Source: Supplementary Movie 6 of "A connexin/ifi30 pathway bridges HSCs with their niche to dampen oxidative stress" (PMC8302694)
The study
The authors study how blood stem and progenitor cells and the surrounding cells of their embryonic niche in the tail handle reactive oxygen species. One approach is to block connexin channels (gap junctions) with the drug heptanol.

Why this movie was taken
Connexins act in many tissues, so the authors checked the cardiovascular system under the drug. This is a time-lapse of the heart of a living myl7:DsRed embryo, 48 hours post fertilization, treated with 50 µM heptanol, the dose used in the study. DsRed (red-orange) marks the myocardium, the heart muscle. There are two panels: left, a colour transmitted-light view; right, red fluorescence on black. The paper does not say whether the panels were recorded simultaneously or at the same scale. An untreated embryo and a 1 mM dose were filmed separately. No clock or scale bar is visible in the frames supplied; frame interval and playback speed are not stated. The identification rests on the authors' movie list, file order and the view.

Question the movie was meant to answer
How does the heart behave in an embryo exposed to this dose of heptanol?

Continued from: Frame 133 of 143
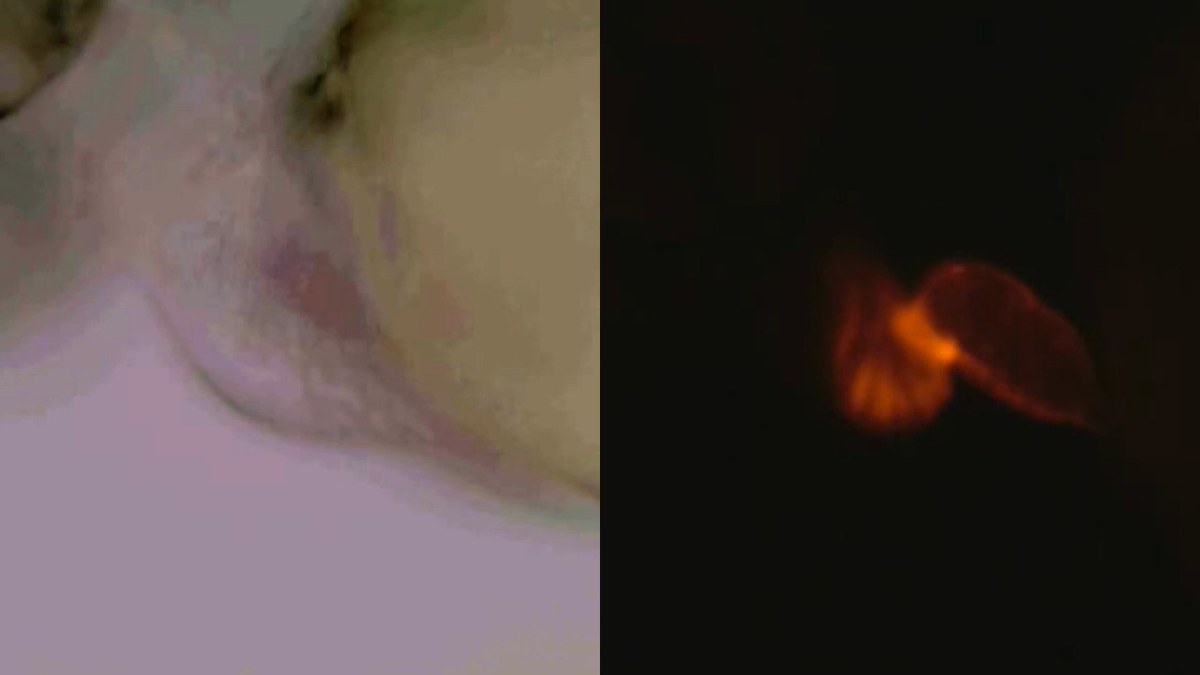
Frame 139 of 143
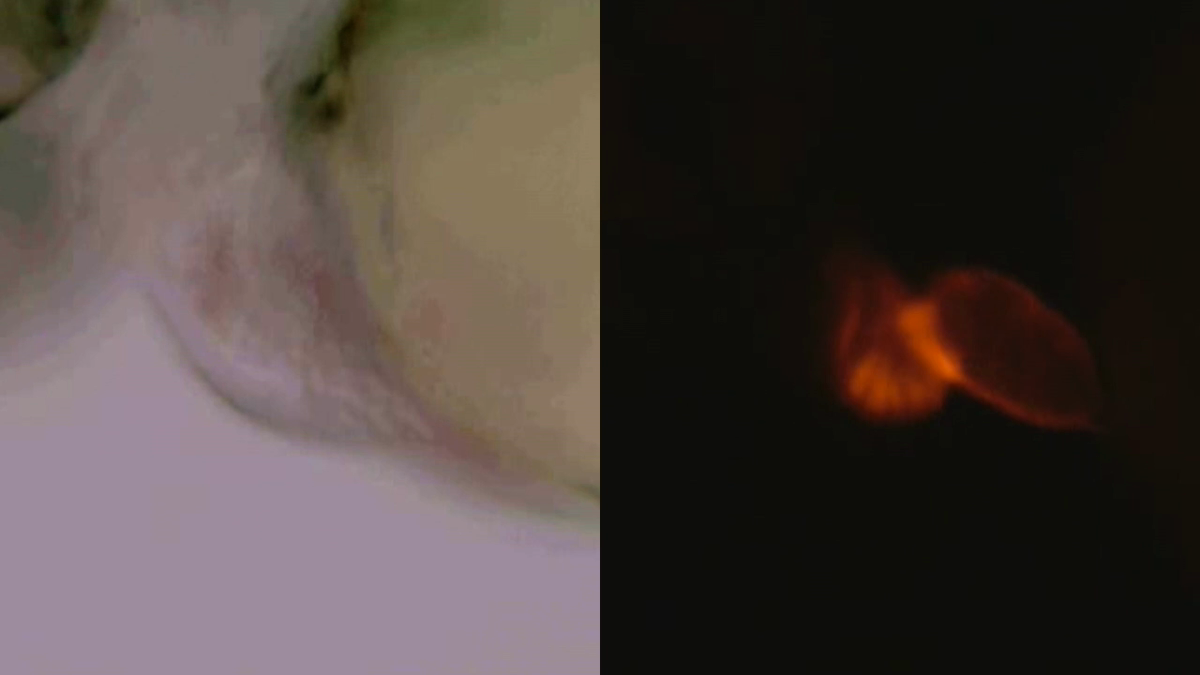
The ventricle first fills further and then is seen contracted under 50 µM heptanol. At frame 136, after the ridged shape of 133, its lower wall drops, its outline enlarges and the atrium's lower wall draws further in, so the atrium is still emptying into it. This supports early filling at frame 133 over early systole. At frame 139 the ventricle's lower wall has drawn up and its ridges crowd into a smaller, flatter chamber, so peak filling and most of the contraction passed between images. The atrium has refilled: its lower wall bows outward as its roof sinks slightly. The atrioventricular band lengthens and loses its bright spot, and its lower end swings outward with the atrial wall, probably because the shortening ventricle pulls the junction with it.

Again no visible region is left bulging, which fits enough remaining connexin coupling to recruit the ventricle together; subtle slowing remains untestable.

The blood patch near the yolk pales and a faint second patch appears headward, consistent with blood moving forward through the heart. With the panels' timing unmatched, I cannot assign that movement to this contraction.

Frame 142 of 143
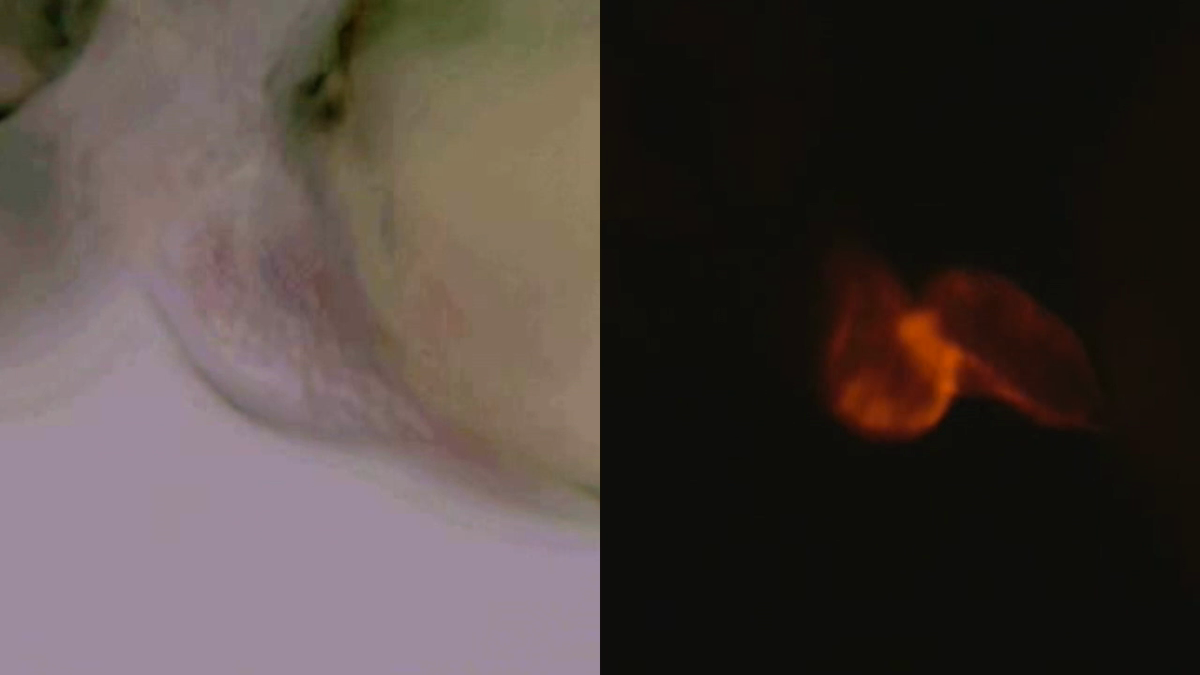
The heart goes from contraction back to filling under 50 µM heptanol: the ventricle relaxes as the atrium shortens. The contracted shape holds through frame 141. At 142 the ventricle's lower wall has dropped and rounded, its ridges have softened and its lumen has reopened. The atrium's lower wall has pulled inward while its roof has sunk only slightly, so the atrium is near the end of emptying. The atrioventricular band bends into the ventricular wall, probably drawn by both chambers.

Reciprocal filling and emptying have persisted to the end of the movie, with ventricular excursions as large now as at the start, no arrest and no visibly isolated patch of ventricular muscle. Enough connexin coupling probably remains to recruit both chambers, although the movie does not measure coupling. Sparse sampling leaves rate, 1:1 conduction and mild slowing unresolved.

Blood near the yolk gathers into a more compact patch while the headward patch pales, so blood is probably still moving, but I cannot assign it to this beat.

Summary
The embryonic heart moves blood from the yolk side toward the head by contracting its atrium and ventricle in alternation. Pacemaker current normally spreads between cardiomyocytes through connexin channels, which heptanol can close. The movie opens on one held image of a full atrium and contracted ventricle (frames 1 to 9), then the heart beats to the end. New DsRed images arrive about every third frame, so beats are often sampled only once or twice. Where they are followed closely (frames 22 to 28, 40 to 49, 52 to 64, 103 to 118) the order is the same: the full ventricle contracts as the atrium deepens, a bright spot returns on the shortened atrioventricular band, the atrium's lower wall pulls in as the ventricle widens, and the ventricle fills (frames 10, 78, 99, 127, 142). Ventricular ridges gather together across the visible wall, and the ventricle's outline shrinks by about a fifth from full to contracted, as much late as early. If that order always holds, about 14 beats or more pass between frames 10 and 142. No steady interval can be extracted. Blood shifts in the transmitted view show no consistent relation to the DsRed heart, so the panels were probably recorded separately.

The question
At 50 µM heptanol the heart keeps beating, with reciprocal filling and emptying of both chambers from frame 10 to frame 142. I saw no arrest, isolated ventricular patch, progressive dilation or fading excursion. Contracted frames 28 and 58 against filled frames 10 and 127 show this best. The companion movies sharpen the answer: the untreated heart's DsRed pattern changes by a similar amount from image to image (median 8%, against 12% here), whereas in the 1 mM embryo the chambers scarcely move (2%). These are single embryos in different views, so they show that gross pumping is preserved, not that it is identical to untreated. Enough connexin coupling probably remains, although the movie does not measure coupling or how strongly this dose blocks the channels. In perfused adult mouse hearts 0.1 mM heptanol already slowed conduction and heart rate [PMC9321110], so mild slowing is a fair concern. Rate, regularity, atrioventricular delay, 1:1 conduction and output are unresolved here.

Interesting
The contracted ventricle repeatedly forms radiating ridges that soften on filling (frames 28, 58, 10). They are more likely reversible wall folds than trabeculae, which begin at about 55 to 60 hpf [PMC11234374]. I am confident of the pattern but not its cause; light-sheet imaging with a membrane marker at 48 and 72 hpf, with and without Erbb2 inhibition, would separate them.

The lower end of the atrioventricular junction swings outward with the atrial wall as the ventricle contracts (frames 103 to 112, 139) and inward as the atrium shortens (118, 136). Moving this junction may help the contracting ventricle enlarge and refill the atrium. The movement is fairly certain, its function speculative, and tilt could contribute. High-speed volumetric tracking of the junction with blood-cell velocity would test it.

During filling the atrium's lower wall pulls in first (frames 118, 136) and its roof sinks later, when the ventricle is full (frames 10, 130). This could reflect a travelling contraction, regional differences in muscle or passive pull from the ventricle. Confidence is moderate, because the order is pieced together from several beats. Calcium imaging with wall-strain mapping, in treated and untreated embryos, would distinguish these.

